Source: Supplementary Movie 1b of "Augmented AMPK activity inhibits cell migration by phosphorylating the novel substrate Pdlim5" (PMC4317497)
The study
The authors ask how the energy-sensing kinase AMPK affects cell migration, looking at serine 177 (Ser177) of the actin-associated protein Pdlim5. In a mouse vascular smooth muscle cell line from thoracic aorta (p53-knockout), they deplete endogenous Pdlim5 by siRNA and add back siRNA-resistant EGFP-Pdlim5 by adenovirus: wild type, S177A (cannot be phosphorylated at this site) or S177D (mimics phosphorylation).

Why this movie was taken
It is one of three matching scratch assays (a, wild type; b, S177A; c, S177D), without AMPK activator. By caption and file order this is S177A; no label in the frames confirms it. Cells on collagen-coated glass were scratched with a pipette tip 8 h after plating. Single panel, differential interference contrast (DIC) in grey; EGFP is not shown. One image every 5 min for 8 h in total; frames are repeated in the file (about 100 distinct of 570). No clock or scale bar is printed.

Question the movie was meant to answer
How do cells carrying S177A-Pdlim5 behave at the scratch edge over 8 h, and how far and in what directions do they move?

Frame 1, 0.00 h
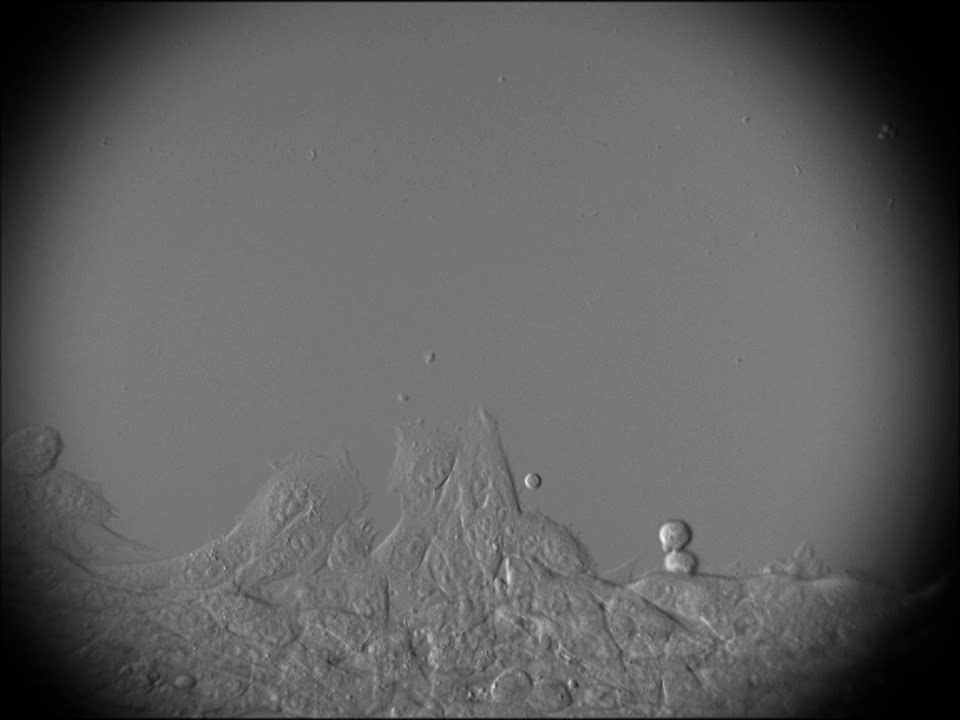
A sheet of vascular smooth muscle cells has lost its neighbours on one side, and the cells at the cut now face open collagen. Such cells normally crawl by polymerizing branched actin under Rac1 control to push out a thin lamellipodium, gripping collagen through integrin adhesions, and using myosin on stress fibres to pull the body forward and release the rear. Pdlim5 sits on this actin machinery. If this is the S177A line, its Pdlim5 cannot be phosphorylated at Ser177, so the movie asks how cells move when AMPK cannot signal through that site; DIC shows cell shape, not Pdlim5 or Rac1 activity.

The edge cells are already polarizing, though unevenly. One leader has spread a broad, thin lamella with a ragged, spiky margin ahead of its nucleus, while a neighbour tapers to a narrow point still joined to the crowd behind. Between protruding groups the border forms smooth concave arcs, probably held under actomyosin tension, and farther along it is nearly straight with little protrusion. Behind it, cells are densely packed and overlapping. The rounded pair on the quiet stretch could be dividing, dying or loosened by the scratch; one frame cannot decide. Most of the wound is still cell-free.

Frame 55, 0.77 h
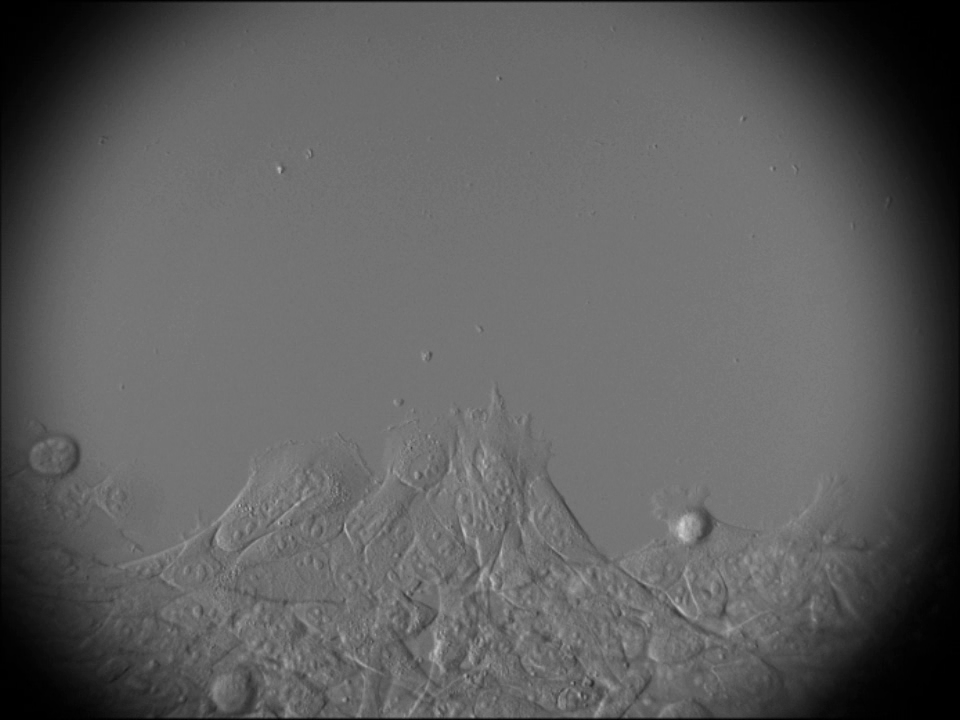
The edge cells are broadening their protrusions and drawing together more than they are travelling. The tapered leader has turned its narrow point into a wider front with several spikes, probably actin bundles within or ahead of a thin lamellipodium. Its foremost spike extends and shortens repeatedly, so the tip gains only a fraction of a cell length. The cleft between this group and the broad leader is filling as neighbouring cells spread into it, while the bulging cell on the other flank flattens into a smooth, taut border, probably under actomyosin tension.

The formerly quiet stretch has become active: its border moves forward and thin lamellae appear there. The rounded pair has settled into one compact body, from which a ruffled sheet fans into the wound. This makes death less likely; reattachment and spreading fit better, although the sheet could belong to a cell beneath. Protrusion is therefore possible here, but whether it becomes sustained migration remains open.

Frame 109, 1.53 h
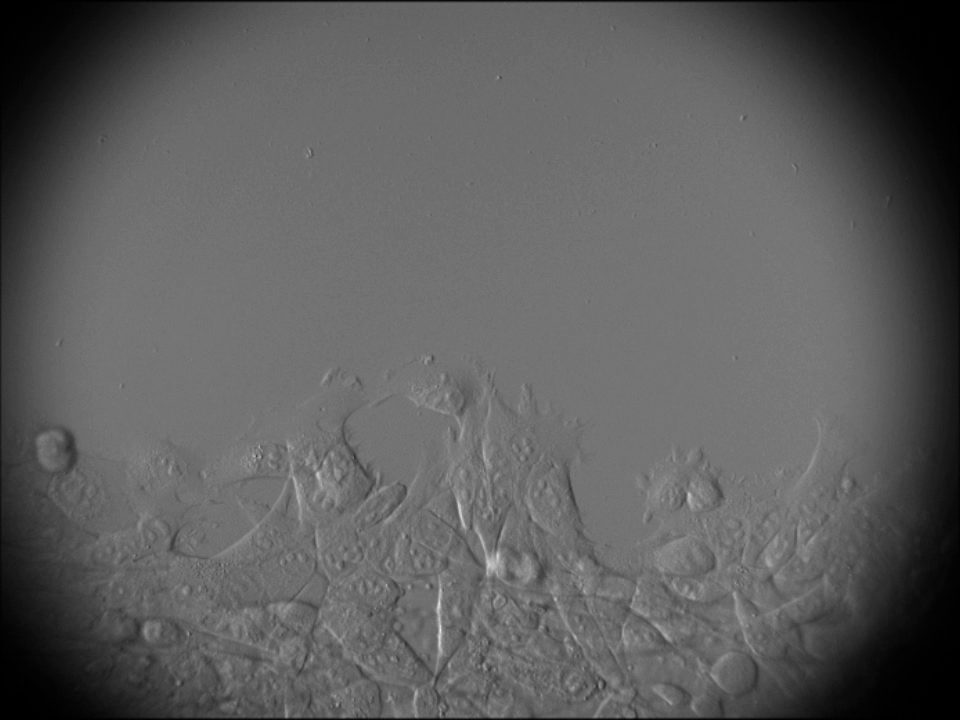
The edge cells first link up into a broad front, then part of that front tears open. The neighbours between the broad leader and the spiky group spread until their lamellae form a nearly continuous margin. Then, within minutes, a large oval gap opens behind the foremost bridging cell and a smaller one beside the leader. The leader's body bunches up, and smooth arcs and thin taut strands border the gaps. Such speed suggests elastic recoil after cell-cell or collagen adhesions failed under myosin tension; crawling apart would be slower. The central tip has barely gained ground, although its neighbour has advanced.

Proliferation continues alongside migration. A cell in the crowd elongates and becomes two round bodies, probably at cytokinesis, and another at the base of the spiky group stays round for about half an hour, then looks two-lobed. On the formerly quiet stretch, the compact body resolves into two spreading lobes with a ruffled margin, so the pair was probably recently divided daughters.

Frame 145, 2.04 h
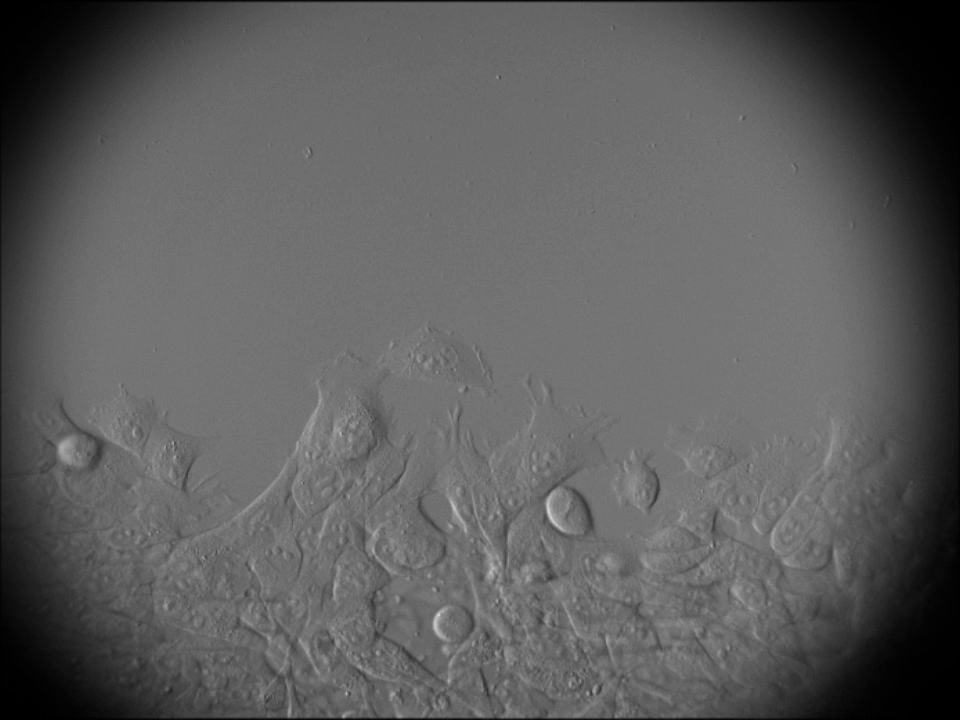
The edge cells are trading cohesion for individual movement. The foremost bridging cell loses its link to the spiky group and becomes a crescent, with a ruffled front toward open collagen and a smooth, concave rear. This suggests Rac-driven protrusion in front and myosin contraction behind, though DIC shows neither activity. It advances only modestly, while the group it left narrows and its tips fall back slightly, probably because it lost a forward anchor.

Beside the broad leader, a thin bridge holds until just before the end, then breaks and opens the smaller gap to the wound. The leader's body moves forward along a long, taut flank, perhaps freed from sideways restraint.

Division also remodels the edge: the tall flank cell and a spindle-shaped cell in the crowd round up, probably entering mitosis, and so temporarily stop crawling. On the formerly quiet stretch, the probable daughters separate; one spreads a ruffled sheet, while the other stays compact and spiky.

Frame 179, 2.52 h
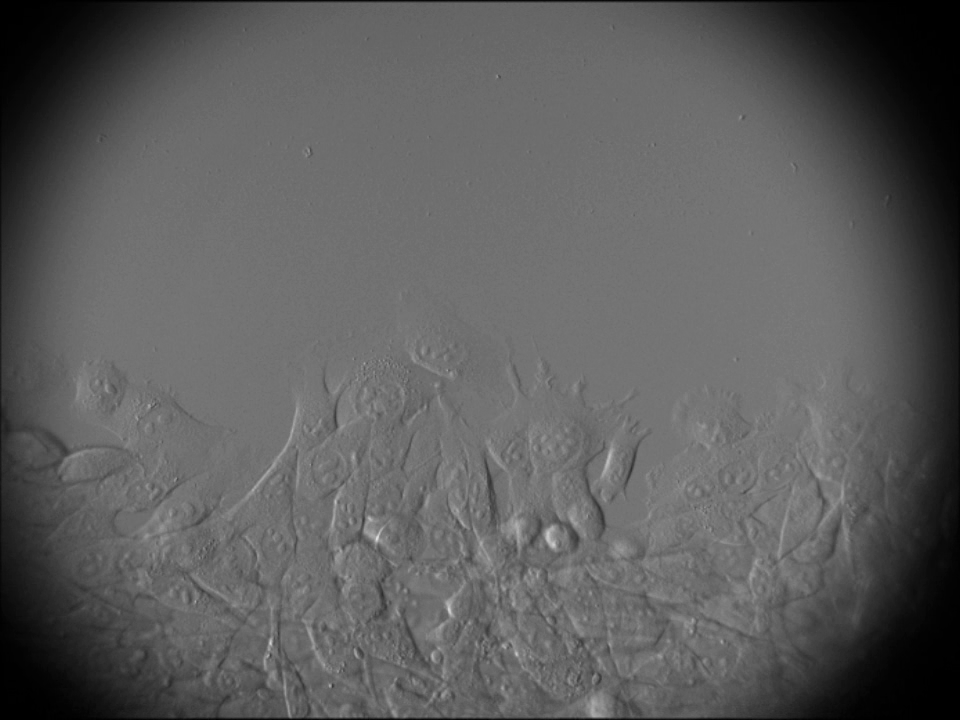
The edge cells knit back together, so the separation noted last time was temporary. The bridging cell loses its crescent shape and spreads a broad, very thin lamella forward, while its nucleus barely moves. The broad leader's body advances until the two overlap, and lamellae from behind refill the torn gap within about a quarter of an hour. Open collagen there probably released protrusion from contact inhibition. The spiky group also moves forward and grows more finger-like projections, and the leading cells on the far flank advance, so forward motion is now shared along the edge.

The rounded flank cell and a cell in the crowd each split into two within about ten minutes, confirming mitosis. A third cell, behind the leader, rounds up and divides by 2.28 h. The flank daughters begin flattening almost at once, as integrin adhesions presumably rebuild, and one elongates toward the wound. Division is therefore adding cells to the edge, so edge advance alone does not measure migration.

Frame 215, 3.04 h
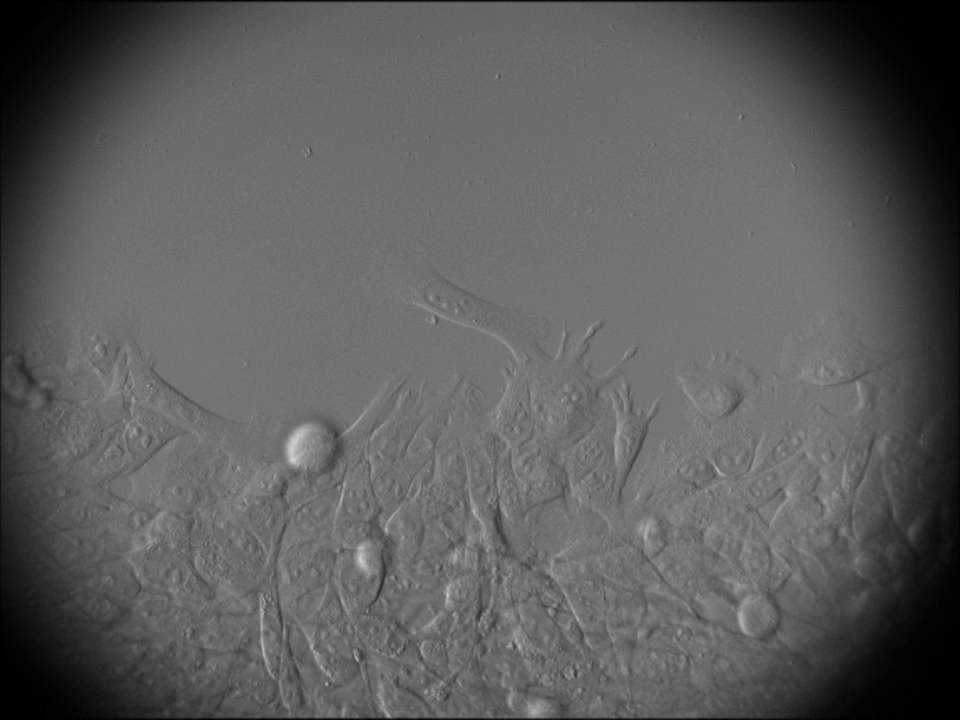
The edge's reunion fails as the broad leader probably rounds up for mitosis. By 2.61-2.70 h its nuclear outline and nucleoli blur while nearby granules stay sharp, as expected in prophase, and a slit opens behind the bridging cell. Between 2.70 and 2.78 h the leader's sheet collapses, and what is probably its body draws back as a thick oval, then becomes a smooth sphere still tied to a neighbour by a thin fibre. In other cells, mitotic entry dismantles focal adhesions [PMC9106588], which would let actomyosin tension clear the spread area within minutes. Detachment without division is less likely but not excluded.

The bridging cell persists forward, stretching between a thin front lamella and a long tail anchored to the spiky group, whose overall position changes little. Its nucleus advances about one nuclear length in half an hour, so the tether does not yet stop it. Cells uncovered by the collapse present spiky fronts to the new space, while a far-flank leader edges ahead of its neighbours.

The round cells at the spiky group's base flatten within about ten minutes, as expected of daughters re-adhering. The edge therefore gains ground in places and loses it elsewhere; whether S177A causes this needs the wild-type comparison.

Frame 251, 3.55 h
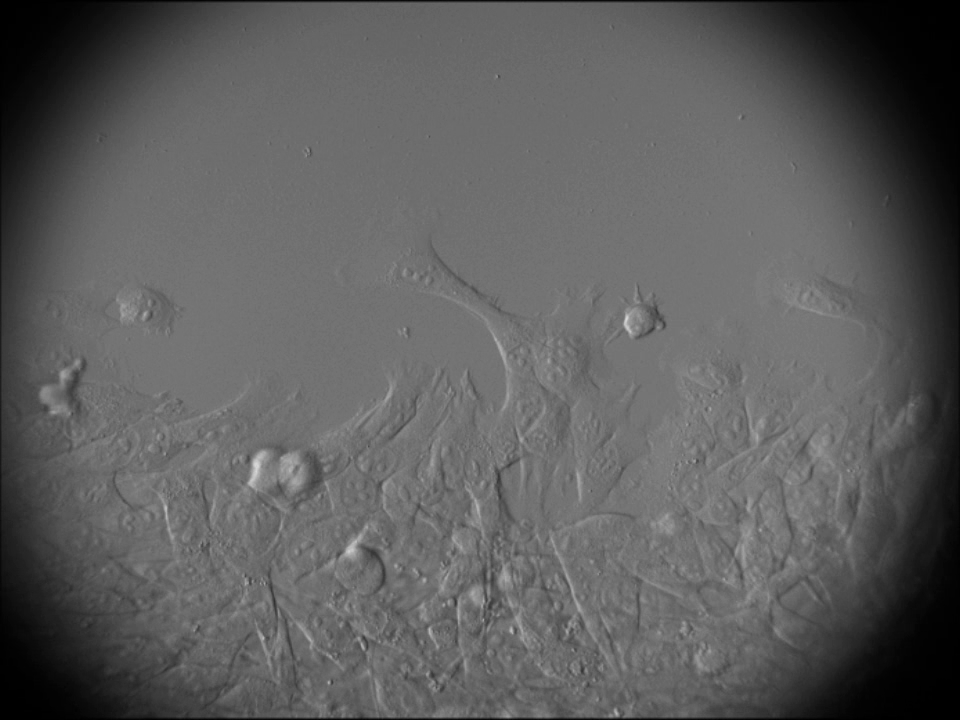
The edge is losing members in two ways: some cells round up to divide, while others break free and crawl ahead. The smooth sphere splits in two by 3.12 h, confirming that mitotic rounding withdrew the broad leader from the edge. Its daughters pivot together but stay round half an hour later, perhaps because they sit partly on other cells. Two more cells in the crowd also divide.

On the broad leader's side, a taut flank disappears within five minutes and a cell leaves its neighbours, spreading alone about a cell length into the wound. A slender cell beside the spiky group pulls in its tail, then moves forward, consistent with myosin-driven rear release; it ends rounded with spikes, probably retraction fibres, either entering mitosis or loosening. The far-flank leader shortens, then re-elongates well ahead, trailing a long thin tail.

The spiky group advances and replaces several spikes with a broader lamella, while the bridging cell gains little, still tethered behind. Motility is substantial but poorly coordinated.

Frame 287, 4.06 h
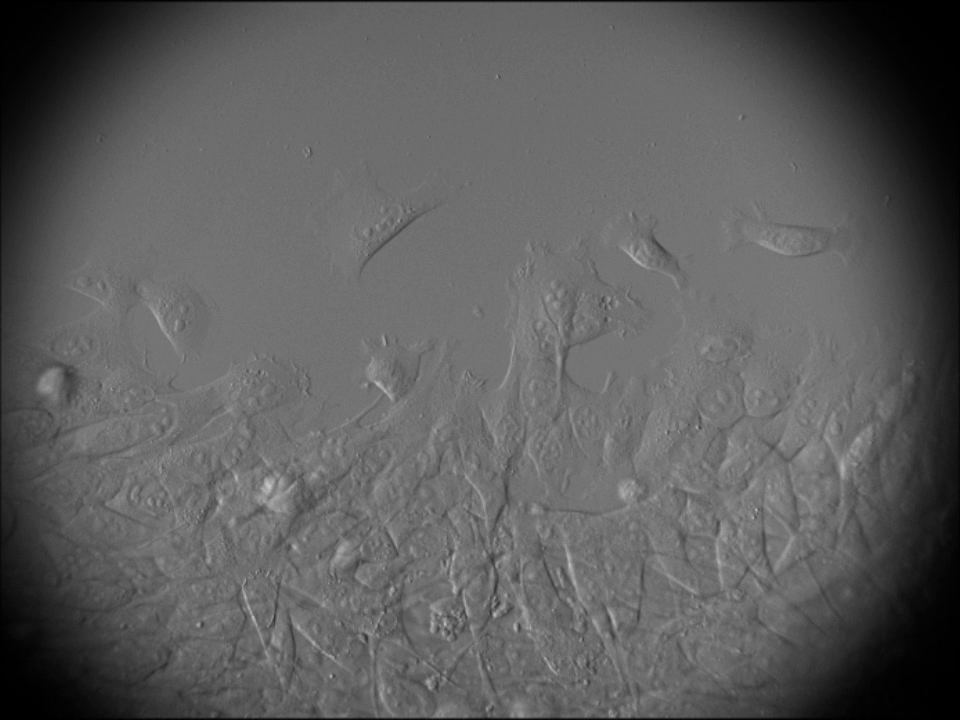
Rear release now lets individual cells escape the edge, but escape does not guarantee sustained travel. The bridging cell loses its long tail within five minutes, and its nucleus jumps nearly one nuclear length in about ten minutes, so the tether had probably been holding it back. Part of the taut strand probably recoiled into the spiky group, whose cells briefly bunch up and then respread forward. Once free, the bridging cell spreads a broad fan with a smooth, taut rear while its nucleus nearly stalls, so the tail was not its only limit.

The rounded spiky cell flattens, briefly touches the spiky group, then leaves as a spindle and moves ahead. It shows no division, so contraction after tail release explains its rounding better than mitosis. The far-flank leader also sheds its tail and advances, but then lies along the wound with lamellae at both ends, so its polarity is divided.

The broad leader's daughters sprout radial spikes but remain thick, while those in the crowd begin to flatten, so adhesive area returns slowly there. Another edge cell bunches forward on a thin tether.

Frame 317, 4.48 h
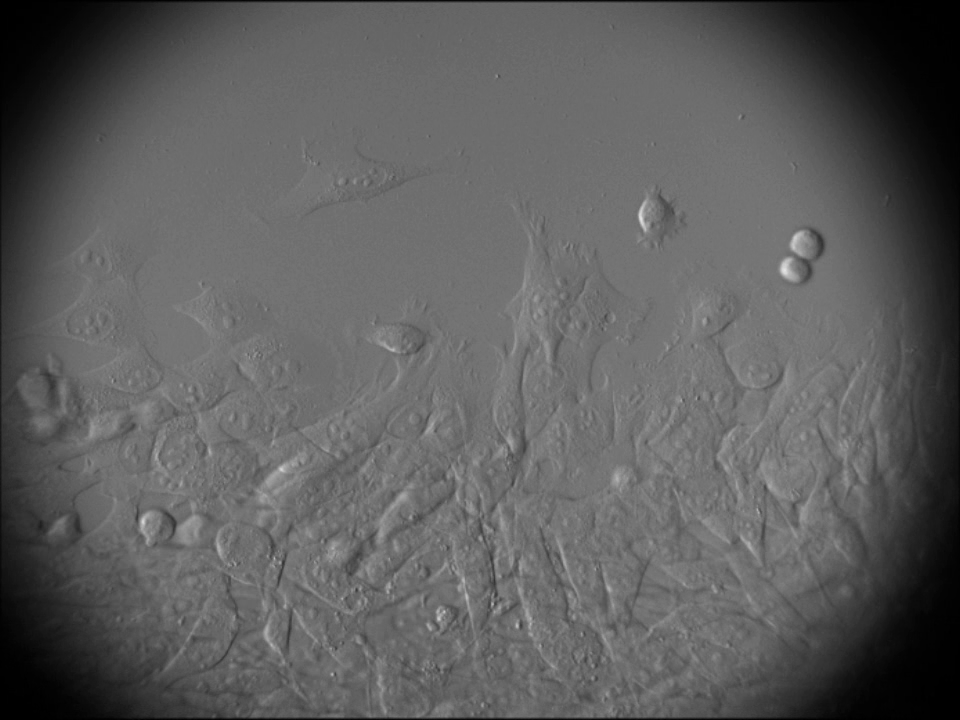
Mitosis now halts one of the two escaped front-runners. The far-flank leader rounds into a smooth sphere by 4.13 h, furrows at 4.41 h and becomes two daughters by 4.48 h, so the two-ended shape I read as divided polarity may have partly reflected approaching mitosis. The other, formerly a spindle, contracts, re-extends at both ends, then bunches again among short spikes. With no division visible, unstable front-rear polarity fits best.

The bridging cell trades its fan for an elongated form lying mostly along the wound, yet its nucleus still moves toward open collagen by nearly one nuclear length, with no new tail release to explain it. One spiky-group cell sends a long, narrow projection forward while the nuclei behind follow slowly. The tethered edge cell also advances modestly.

Behind the broad leader's former position, two neighbouring cells thicken and round by 4.13 h, and the crowd opens a gap between them in the next image. At least one becomes a clear pair by 4.48 h and another cell close by divides, so mitotic withdrawal best explains the gap, with actomyosin tension probably widening it. The edge ahead spreads into a flatter sheet.

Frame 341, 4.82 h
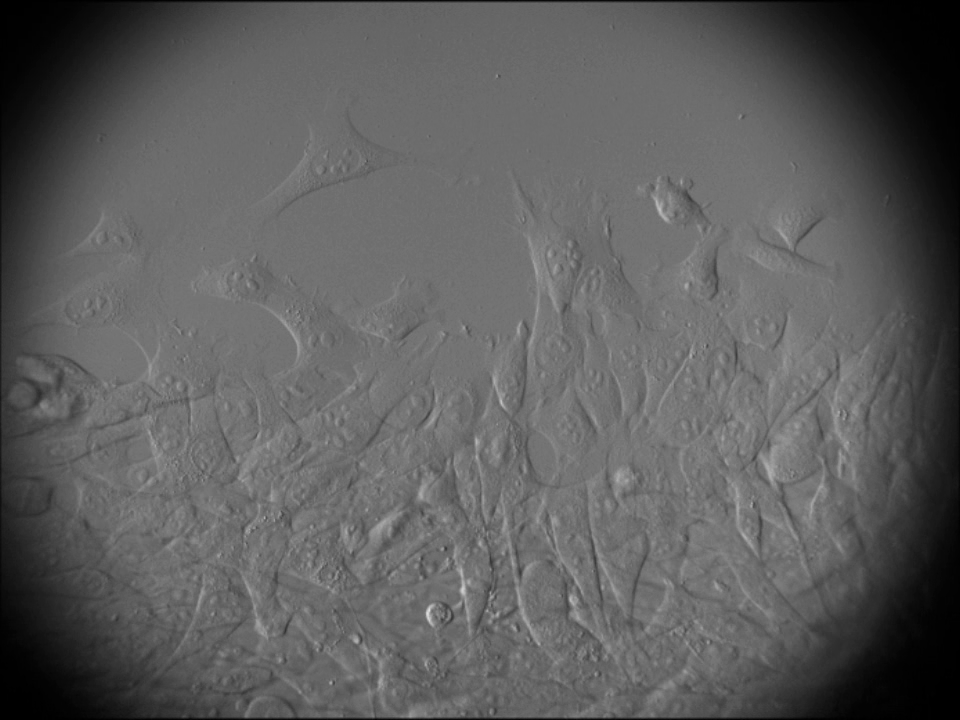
The edge regains adhesive area as divided cells re-spread, while tension keeps tearing thin links open. The far-flank daughters stay round until about 4.54 h, then flatten within minutes and spread as a triangle and a crossing spindle, so integrin adhesion and protrusion return soon after mitosis. In the crowd behind the broad leader's former position, the round bodies also flatten and the gap closes, which supports division as a contributor there.

Nearer the wound, an oval gap appears behind two edge cells by 4.65 h. Its smooth concave border suggests actomyosin tension; by 4.82 h one cell's side link has gone and the gap opens to the wound, while the other link holds.

Forward motion is modest but real: nuclei in the spiky group now follow their projections, and the bridging cell's nucleus advances as its body becomes three-cornered, still without one dominant front. The tethered cell flattens into a lamella. The stalled front-runner stays compact and knobbly, and is touched by an edge cell extending from behind.

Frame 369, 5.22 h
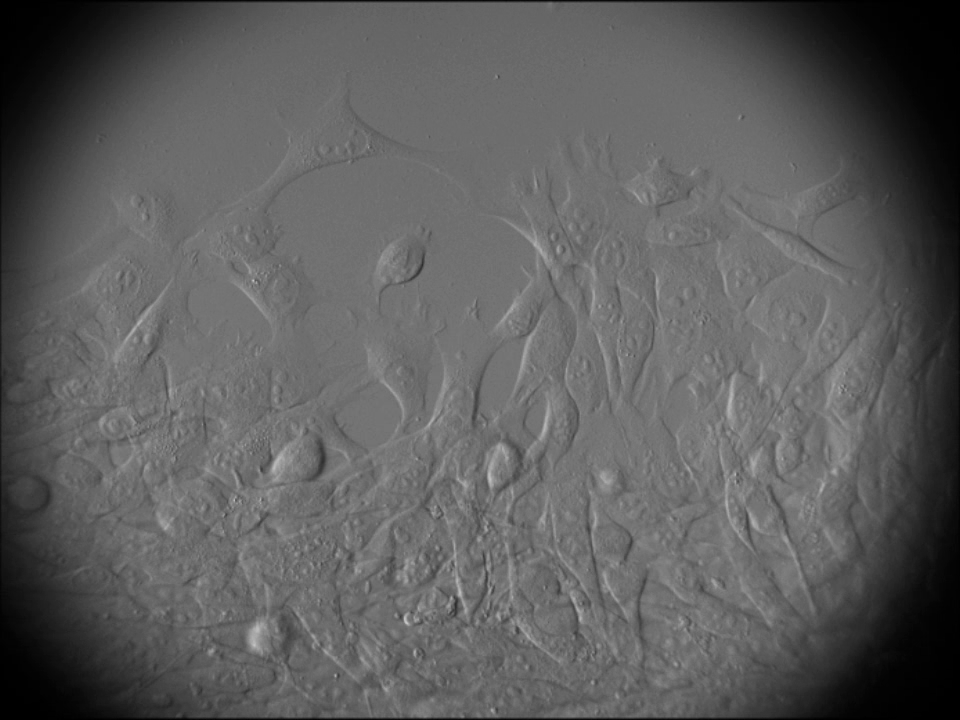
The edge cells advance at the front while cell contraction opens space behind them. The bridging cell's nucleus gains a little ground, but its side arms lengthen into a smooth arch that appears to rejoin neighbours on both sides, so its escape was only partial. The tethered cell pulls in its lamella within five minutes, moves forward, and ends rounded on a thin tail, as before rear release. The stalled front-runner flattens again beside the spiky group, whose broad, fingered front and nuclei also advance.

In the crowd behind, an elongated cell withdraws its wound-facing end by 5.15 h and balls up by 5.22 h as a gap opens where it had lain. Here retraction of one cell, perhaps entering mitosis, probably pulled the sheet apart. Another cell rounds nearby; toward the far flank, one round cell becomes two by 5.09 h and quickly flattens, and a bulging spindle becomes lobed, probably dividing. Proliferation thus still adds cells while loosening the sheet.

